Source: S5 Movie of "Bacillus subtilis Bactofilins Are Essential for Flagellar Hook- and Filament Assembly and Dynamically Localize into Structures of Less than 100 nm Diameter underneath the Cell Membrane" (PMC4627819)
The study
The authors examine two bactofilins, BacE and BacF, in the rod-shaped bacterium Bacillus subtilis. Bactofilins are a widespread family of bacterial proteins implicated in cell shape and motility. The authors test their role in swimming and in building the flagellum, and image fluorescent fusions in living cells.

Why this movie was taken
It is the second example of live cells expressing YFP-BacE (yellow fluorescent protein on the N-terminus of BacE). The single grey channel shows YFP fluorescence, brighter where there is more fusion protein. The matching figure uses strain JEA102, in which the fusion is xylose-inducible, replaces the native gene and supports swimming; the caption does not name the strain, so this is likely but not certain. Cells were in late exponential growth and illuminated with a 515 nm laser. The text gives 0.2 s intervals (200 ms stream acquisition) for this kind of movie; the file has 51 frames. No clock or scale bar is visible in the frames seen, and the pixel size is not given.

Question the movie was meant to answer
Where is the YFP-BacE signal in the cells, and how does it behave over time?

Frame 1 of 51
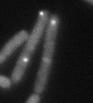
Bacillus subtilis is a rod-shaped bacterium that swims with many flagella, each anchored by a basal body in the cell envelope and built outward from there. BacE is a bactofilin, and bactofilins studied in other bacteria self-assemble into polymers without needing a nucleotide, often acting as local scaffolds at the membrane. Here YFP-BacE reports where the protein gathers, and sub-second imaging should show whether its assemblies stay put, roam, or exchange with a free pool.

At the start the cells hold BacE in two states. A diffuse pool fills every rod, probably dispersed monomers or small oligomers, while a few compact foci mark sites where many copies are concentrated. One long rod carries two bright foci, one against the side of its pole and the other well along the body. Its neighbour has a focus just inside its pole and a much fainter patch near mid-length, which could be a small or out-of-focus assembly, or an early division site. The dark gap between this neighbour and the next cell in line suggests a completed or nearly completed septum. Other cells, partly out of view, show only diffuse signal, so large clusters are few. Without a flagellar marker, I can't say whether any focus sits at a basal body, and one frame says nothing about mobility.

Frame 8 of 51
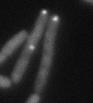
BacE's clusters roam while the cells stay put, so at least these assemblies are not fixed to the wall. In about 1.4 s the mid-body focus of the long rod travels a little over one cell width toward the pole, in uneven steps: it hardly moves for about 0.4 s, then covers about half a cell width within a single 0.2 s frame. Its polar focus first dips slightly into the cell and then moves to the tip. In the neighbour, the polar cluster wanders around the cell end and is once smeared across nearly its whole width, probably because it moved during a single exposure.

Such speed far exceeds that of wall-synthesis machinery in this species, about 35 nm per second [PMC7468405], and suits diffusion of a large particle, perhaps along the membrane, though directed bursts aren't excluded. The foci dim and then brighten again, suggesting blur or changes in depth rather than disassembly.

The neighbour's faint mid-length patch fades within about a second without visibly moving. That weakens my division-site suggestion but doesn't rule it out; it may also have been a small assembly that left focus or dispersed.

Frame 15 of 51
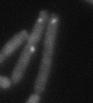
BacE's clusters are not tied to a pole or to a track along the cell. Over 1.4 s the long rod's polar cluster leaves the tip, rounds the shoulder and moves down one flank, ending about one cell width from the pole. Its mid-body cluster stops advancing poleward and even slips back slightly. It moves to one side, then crosses to the other within about 0.4 s, smeared across the rod midway. This loss of direction favours random diffusion over transport, though I can't tell whether it crosses through the cytoplasm or around the membrane.

Each cluster also nearly vanishes at some point, and the polar one is sharp again 0.2 s after its faintest point. That supports movement in depth, since a large assembly would hardly dissolve and rebuild so fast.

The neighbour's cluster keeps moving but stays near its pole, perhaps held loosely, perhaps by chance. Its faint mid-length patch flickers back weakly at the same place. A small assembly held there or an early division site would fit that better than a roaming cluster, though the signal is barely above the diffuse pool. The large clusters, roaming this freely, are unlikely to be anchored to flagellar basal bodies at these moments.

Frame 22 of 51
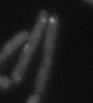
BacE's clusters keep roaming, but over these 1.4 s the long rod's two move mostly across the cell, with little net travel along it. Its mid-body cluster passes back to the flank it occupied before its last crossing, and the polar one, still about a cell width from the tip, drifts past the midline toward the side facing the neighbour. Such reversals fit diffusion, perhaps around the membrane, with the nucleoid possibly hindering long-axis movement.

The mid-body cluster fades as it crosses and briefly becomes two weak patches on opposite sides, then mainly one spot. Fast motion within one exposure could do this, but I can't exclude brief splitting or partial dispersal. The polar cluster weakens before its crossing and stays weak for about a second, as expected if it lies above or below the focal plane, though loss of protein from it would look the same.

The neighbour's cluster nears its tip and is brightest when it barely moves, then smears and weakens as it moves again, supporting blur as one cause of dimming. The diffuse pool is down to about 60-70% of its starting brightness in all the rods, probably because the laser is bleaching YFP, so slow dimming of a cluster can't be read as loss of protein.

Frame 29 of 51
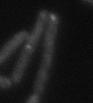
BacE's clusters stay highly mobile but explore small territories, which looks like confined diffusion rather than transport. The long rod's mid-body cluster smears across the cell, drifts about a third of a cell width away from the pole, then is compact again at almost its starting position. The neighbour's cluster swings to the flank facing the long rod and returns toward its tip, so it has kept to one cell end for about 5.6 s. It nearly fades out on the way and is bright again 0.2 s later, too fast for a large assembly to dissolve and rebuild. Nucleoids exclude large protein aggregates in this species [PMC10536567] and could be hemming both in, but DNA isn't labelled here.

The long rod's polar cluster sharpens on its inner flank, then weakens and is lost from view; only a faint patch remains near the tip. It has come back from such dimming before, so a move out of focus is likelier than disassembly, though bleaching now contributes as the diffuse pool nears half its starting brightness. Clusters of the two rods briefly lie side by side across the gap, but they then separate, so this gives no sign of exchange between cells.

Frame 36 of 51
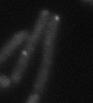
BacE's mid-body cluster now escapes the small territory I had assigned it, so its confinement is looser than I suggested. In the long rod it stays near its previous position along the cell for about 0.2 s while crossing to the inner side, then shifts away from the pole, fading as it moves to the outer flank and ending about two-thirds of a cell width farther along. By the earlier notes, this undoes about half of its first poleward run. A reversal like that suits diffusion better than transport, and any nucleoid barrier must be leaky.

The neighbour's cluster crosses to its outer flank, slides a little down it, then turns back toward the tip. It has kept to one cell end for about 7 s, so weak retention at the pole is becoming more plausible, though slow diffusion could also do this. A weak spot also shows for a single frame farther down this cell, probably a small assembly passing through the focal plane, so the bright clusters may not be the only ones.

The long rod's polar cluster has not recovered its brightness, but a small, weak spot appears at the very tip for about 0.2 s. The loss lasts longer than the earlier brief dimming, so bleaching or partial dispersal now rivals my out-of-focus explanation.

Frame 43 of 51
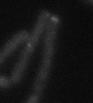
BacE's mid-body cluster reverses yet again. In the long rod it crosses from the outer flank as a smear, gathers into a spot, then returns to that flank, all within about 0.6 s. It then crosses to the inner side as a weak, broad patch, partly sharpens there, and finishes back on the outer flank roughly one cell width closer to the pole, cancelling its recent retreat. Repeated reversals over similar distances are what a diffusing assembly would do, and offer no sign of a motor or a fixed track.

The neighbour's cluster moves from the outer flank across the tip and ends stretched across the cell end. It has now kept to that pole for about 8.4 s, which strengthens the case for weak retention there.

Both clusters become broad and dim at about the same time, just as the rods' outlines also look softest, then partly sharpen. A brief shared focus shift, perhaps with blur, is likelier than two coincident disassemblies. The long rod's polar cluster still has not recovered, and the diffuse pool is at about 40% of its starting brightness, so bleaching probably contributes; dispersal remains possible.

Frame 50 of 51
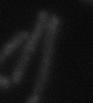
BacE's polar cluster in the neighbour moves from the cell end to the outer shoulder, where it stays compact and bright for about 0.6 s. It still shifts by nearly a fifth of a cell width from frame to frame, as much as in many earlier moments, so it is lingering near the pole rather than stopping. Loose confinement to the cell end fits that better than capture at a fixed site. It has kept to this pole for about 9.4 s.

The long rod's mid-body cluster starts on the outer flank, fades as it crosses the rod, and gathers again into a compact spot on the inner flank before fading from view. Along the cell it slips away from the pole and then comes back, one more reversal. A weak spot reappears briefly at that rod's tip, so some clustered BacE probably persists there.

Within about 0.4 s the neighbour's cluster then spreads and nearly vanishes, too abruptly for gradual bleaching. It could have moved out of focus or dispersed. The rods' outlines have been softening gradually for several seconds, and this cluster was sharp only moments earlier despite that, so the outlines give no clear sign of a sudden focus shift to explain the loss. The remaining broad glow can't separate out-of-focus assemblies from diffuse BacE, so the final loss of foci says little about their stability.

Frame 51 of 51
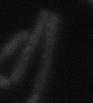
BacE's clusters do not visibly change state in this last 0.2 s. No compact focus returns: the neighbour's polar signal is a weak glow spread across the cell end, and the long rod keeps only a faint swelling along its body. With about two-thirds of the diffuse signal bleached and the outlines soft, this still can't tell defocused clusters from dispersed protein.

Over about 10 s, then, the movie shows YFP-BacE as a diffuse pool plus a few large assemblies that roam and reverse without settling. That behaviour suits diffusion, with loose retention at one pole possible, better than motor-driven transport. Assemblies this mobile are unlikely to be lasting parts of a wall-anchored basal body. In a companion movie of this study, foci of FliG, a rotor protein of the flagellar motor, stay in place. Brief contacts, or a role for the diffuse pool in flagellar assembly, remain possible. Testing that would need a flagellar marker in the same cells, and a membrane label would help show whether the clusters move along the envelope.

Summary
Bactofilins studied in other bacteria polymerise without a nucleotide. Here, *B. subtilis* cells hold YFP-BacE as a diffuse pool plus a few compact clusters, probably assemblies of many copies. At 0 s one long rod carries a polar and a mid-body cluster, and its neighbour has one near a pole. The rods stay in place while the clusters move.

By 1.4 s the mid-body cluster has travelled a little over one cell width poleward. By 2.8 s it has stopped advancing and crossed the rod, while the polar cluster has rounded the tip onto one flank. From then to about 9.2 s the mid-body cluster repeatedly crosses the rod and reverses along it, as a diffusing particle would. The long rod's polar cluster weakens from about 3 s and is lost at about 5.6 s, leaving only weak signals at the tip. The neighbour's cluster keeps to its pole, still jittering on the shoulder near 9 s. By 10 s no compact focus remains, but about two-thirds of the diffuse signal has bleached and the image has gradually softened, so this can't be read as disassembly.

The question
YFP-BacE is spread through every rod and concentrated in a few mobile clusters near poles and along the body. The movie answers this clearly for the main pattern: frame 1 shows both states, and frames 1, 15, 29 and 43 show the mid-body cluster at different positions along and across the rod. The clusters move within fractions of a second and reverse. Successive steps of the mid-body cluster along the cell are uncorrelated, so it shows no lasting direction.

The mechanism is only partly answered. Diffusion within limits fits best, but one focal plane can't separate membrane from cytoplasmic movement. Lasting attachment to basal bodies looks unlikely for these clusters: FliG foci in a companion movie stay in place. No flagellar marker tests it in these cells. Frame 51 can't tell whether clusters dissolved.

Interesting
1. The neighbour's cluster stays at one pole for about 9.4 s, while the mid-body cluster roams farther. This could mean weak polar retention or exclusion by the nucleoid, which keeps other large protein aggregates at poles in this species [PMC10536567]. Confidence is low: in a companion tracked movie one cluster lingers at a pole but eventually leaves, and another leaves early. Tracking many clusters with a DNA stain, with and without nucleoid compaction, would test it.

2. Clusters don't simply follow the amount of diffuse protein. In frame 1 the cell in line with the neighbour has a diffuse pool about 1.5 times brighter but no visible focus, and in a companion movie one of the brightest rods lacks a large focus while dimmer ones have them. Assembly may need rare nucleation, or clusters may be inherited unevenly at division. Confidence is low to moderate, because the cell here is mostly out of view and foci can hide in depth. Whole-cell imaging at graded induction, followed through division, would test this, and a monomeric tag would check for tag-driven clustering.

3. The clusters may move around the membrane, where later work places BacE assemblies [PMC9103452], but this movie alone doesn't show it. The mid-body cluster is sometimes sharp at a flank and smeared while crossing (frames 12, 14 and 15), yet it is also compact near the midline (frames 9 and 17), and overall it is no brighter at the flanks. The neighbour's cluster does dim when it moves fast, so motion blur explains part of the flicker. Fast three-dimensional tracking with a membrane dye would test it.

